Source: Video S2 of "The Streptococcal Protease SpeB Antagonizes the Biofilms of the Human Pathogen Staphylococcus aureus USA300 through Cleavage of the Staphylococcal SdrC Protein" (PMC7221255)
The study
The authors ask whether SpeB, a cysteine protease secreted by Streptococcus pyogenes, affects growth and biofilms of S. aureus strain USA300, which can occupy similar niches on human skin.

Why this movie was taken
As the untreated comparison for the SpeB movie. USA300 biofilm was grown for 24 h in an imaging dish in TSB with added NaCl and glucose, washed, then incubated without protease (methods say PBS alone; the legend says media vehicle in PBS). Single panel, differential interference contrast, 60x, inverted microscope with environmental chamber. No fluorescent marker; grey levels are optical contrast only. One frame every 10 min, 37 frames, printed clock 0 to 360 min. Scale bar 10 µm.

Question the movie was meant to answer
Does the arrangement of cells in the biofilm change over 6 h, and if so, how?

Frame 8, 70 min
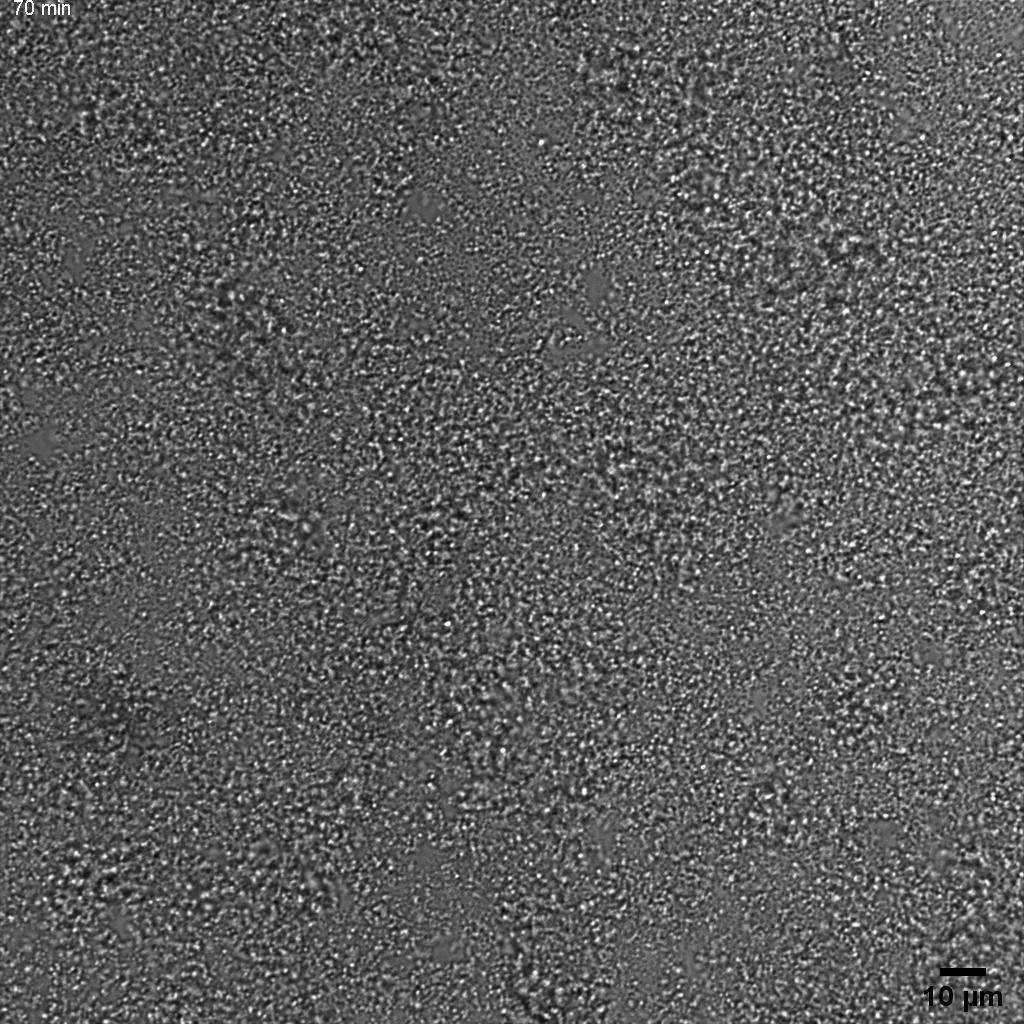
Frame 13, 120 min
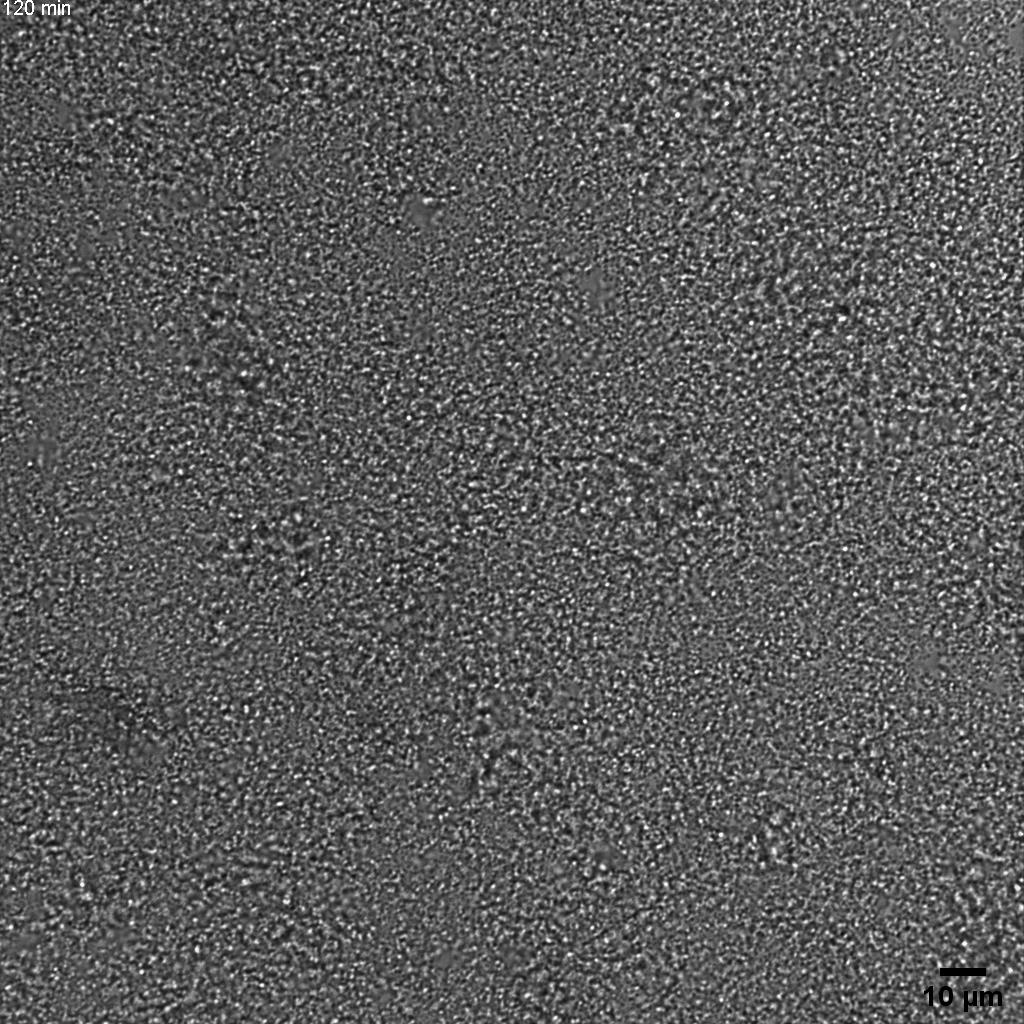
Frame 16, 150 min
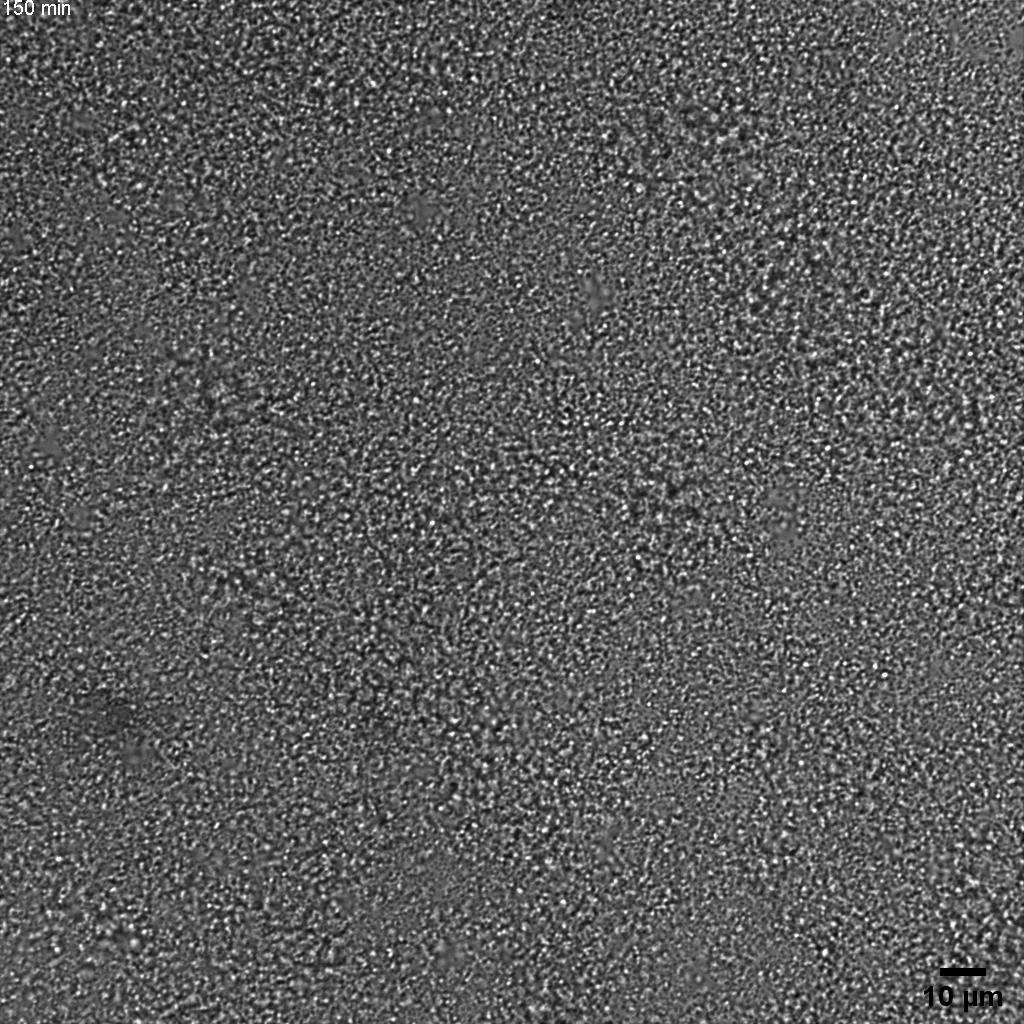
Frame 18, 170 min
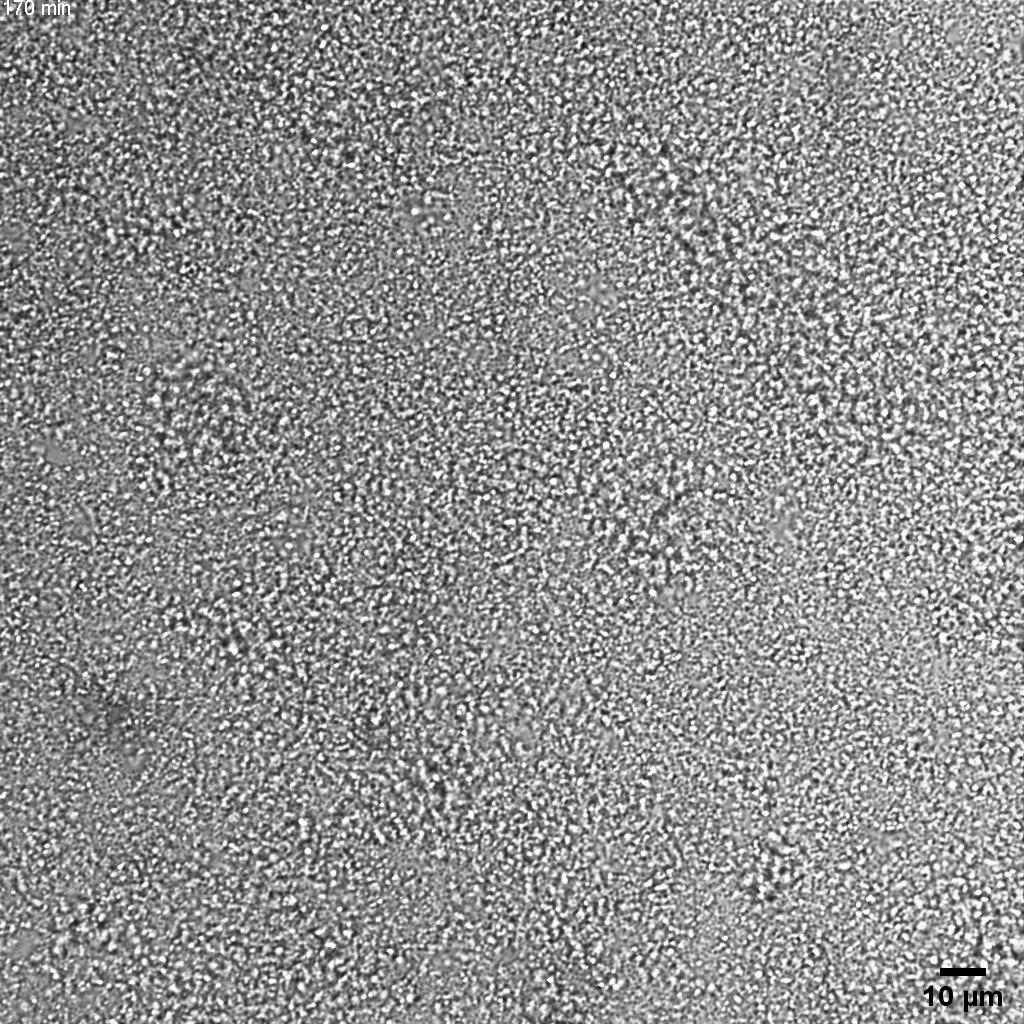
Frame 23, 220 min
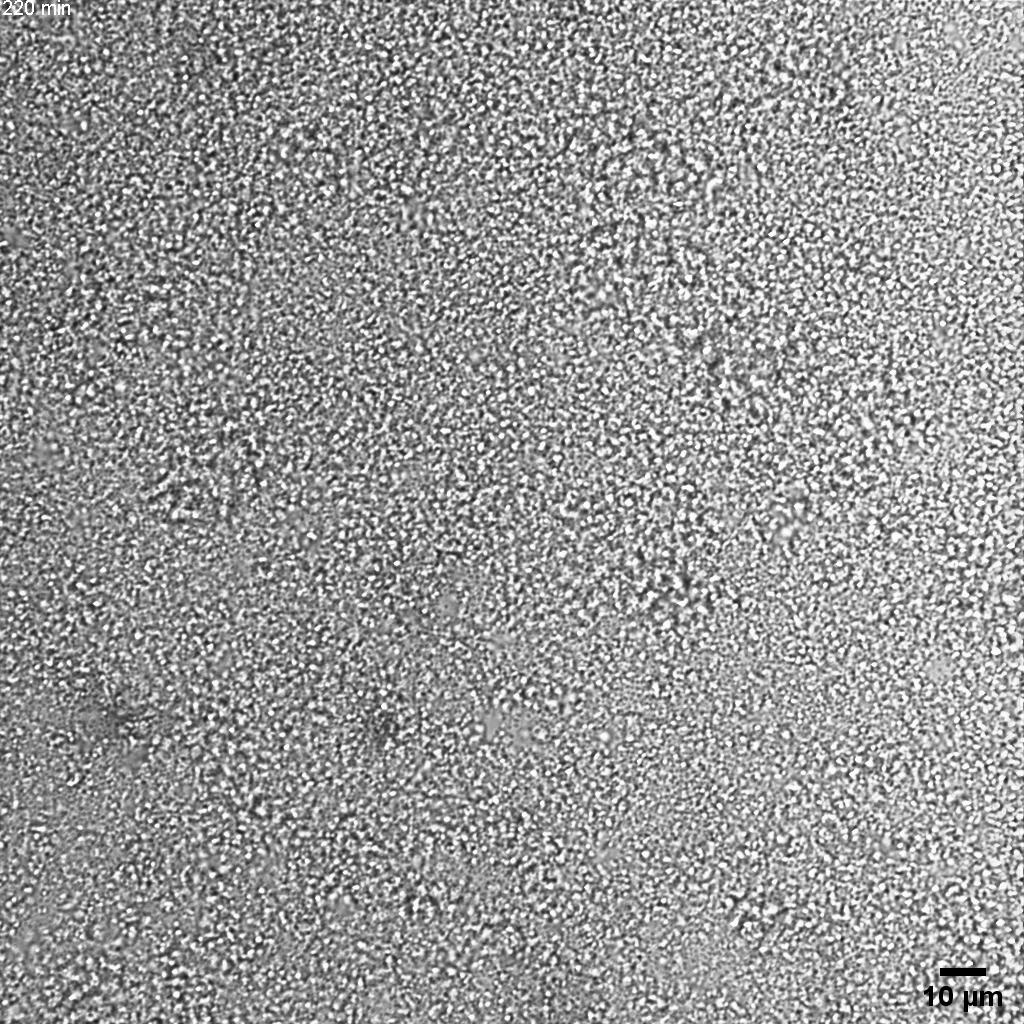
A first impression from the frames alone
Upper layers of a non-motile biofilm slide as cohesive blocks over an anchored basal layer. Seen: mounds and blocks of cells move toward the bottom of the field, and later somewhat to the left, by 1-3 µm per 10 min and 10-20 µm in total. Flat carpet cells and clearings stay within about 1 µm in the intervals compared in the notes, so stage drift does not explain it. Established: S. aureus has no flagella and cannot crawl. Inference: the biofilm has at least two mechanical layers, with upper cells bound to one another more strongly than to the layer below, and a weak steady force (tilt or convection) shears the interface. The background treats the biofilm as one structure. A weak plane between layers could also be where a protease such as SpeB acts first.

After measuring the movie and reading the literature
One Staphylococcus mound band slides over fixed cells
In one untreated Staphylococcus biofilm, pieces of one large band of clumped cells stayed nearly still for about two hours and then slid 5 to 15 micrometres at a time over bottom cells that stayed in place, while the other mounds could not be shown to slide intact.

Limits first. This is one band of mounds in one movie. There is no z-stack, so stacking is inferred; no second untreated movie; and the SpeB movie cannot serve as a control because its mounds disperse almost at once.

The control biofilm shows a fine carpet and coarser mounds. The first reader saw mounds moving from frame 4 and excluded drift. For frames 2-13 that is wrong: the carpet itself drifts 4 µm, and once it is registered the mounds keep their texture within a pixel per frame. Over 110 min, tracked mounds move only 1-3 µm relative to the carpet, part of which could be parallax.

From about frame 14 there is real relative motion, but in a narrower place than claimed. A strict count of non-overlapping windows finds shifted coarse texture in 22 of 1728 windows, in 14 of 24 frame pairs, where about 2 are expected by chance; 17 lie on the upper-right band and 16 of those go down and/or left. The earlier frames give 4 of 792, none down-left. In all 22 the fine carpet stays at zero. At frames 24 to 25 one window has fine texture at (0,0) and coarse texture at (-13,+20) px, with coarse correlation at zero of 0.00; another window on the same pair moves (-6,+11). The carpet is not camera pattern.

Band pieces could be followed for 50-70 min, covering 5 µm in 60 min from frame 13, 14.5 µm in 50 min from frame 22 and about 9 µm in 60 min from frame 24; each was then lost. I withdraw a longer summed path. The central, left and lower-right mounds were lost by frames 14-17 without a measurable slide, and one left block reversed. The mean over all mounds mostly stays at or near zero, and most late windows match nowhere. Rearrangement is therefore the commoner fate.

I infer passive slip of cohesive pieces over anchored cells in this band. The force and the reason for the lag are untested. Growth is possible, since clear areas fill in. A brightness step in both movies at frames 16-18 may mark a disturbance; 20 of 22 strict hits are at frame 17 or later, though mound matching weakens earlier. The idea that SpeB acts at this plane is untested.

The paper reports only that microcolonies did not break up without SpeB. Fig 4 shows a changed layout without comment. Aggregates moving over a basal layer under flow and loose upper layers are known. What remains new is delayed slip without imposed flow: a modest case.

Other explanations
Stage or sample drift: explains nearly all raw motion in frames 2-13; cannot explain late band steps because carpet in the same windows stays at zero. As cause of the late motion 2%.
Rearrangement and turnover (patches loosen, dissolve, form elsewhere): shown to be the commoner outcome outside the band, since tracks are lost and zero matches fall; cannot itself give a sharp shifted match. Main cause of the band motion 8%; main cause in the other mounds more likely than not.
Growth pushing upper cells: clear area falls from 1.05% to 0.16% by frame 13, so growth or spreading is likely; against it, band steps share one direction. As driver 15%.
Focus shift with oblique illumination: could give the early 0.2-0.3 µm residual. Normalised contrast and brightness step at frames 17-19, so a focus change there is not excluded; it does not readily give 10-20 px steps at frames 22-25, when brightness is flat, or different shifts on one pair. 5%.
Trigger by a chamber or operator disturbance: both movies brighten at frames 16-18; most strong hits come after it (20 of 22 at f17 or later), but mound match is already falling at frames 13-16. As contributor about 30%; untested.

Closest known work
Nearest opened: PMC6637047, S. aureus towers arise from a basal layer and under imposed flow break free, shed cells and roll downstream. Same: aggregates move over a basal layer. Differs: imposed shear, another strain, no measurement of two layers in one window. What is left as new: delayed slip of one band in a static dish with no imposed flow, with the carpet measured as fixed underneath.
PMC1082509 (Rupp and others 2005; could not be opened; known here only by title): viscoelastic S. aureus biofilm and rolling migration under fluid shear; probably the nearest concept.
PMC7889892 (opened): Chlorella biofilms have loose upper layers on a strong basal layer, and it says the same is known for bacteria. Differs: organism, erosion test.
PMC5658628 (abstract only): staphylococcal biofilms fail within themselves, not at the surface, under shear.
PMC4683532 (opened): slime-held S. aureus comets move at 230-1200 µm/h on soft agar; setting differs and speed here is about 5-17 µm/h.

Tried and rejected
Fine-texture block matching sees only the carpet and would say nothing slides. Averaging all mounds gives a peak at or near zero in nearly all late pairs: against field-wide sliding in unison, and it hides the band. Envelope tracking hits its search limit late. Neighbour agreement of 836/984 is inflated by overlapping windows; without overlap 100/157 versus 87 shuffled within frames, a weak result. Summed band path of about 34 µm withdrawn. Fixed camera pattern rejected. A check gave no output; rerun as a check.

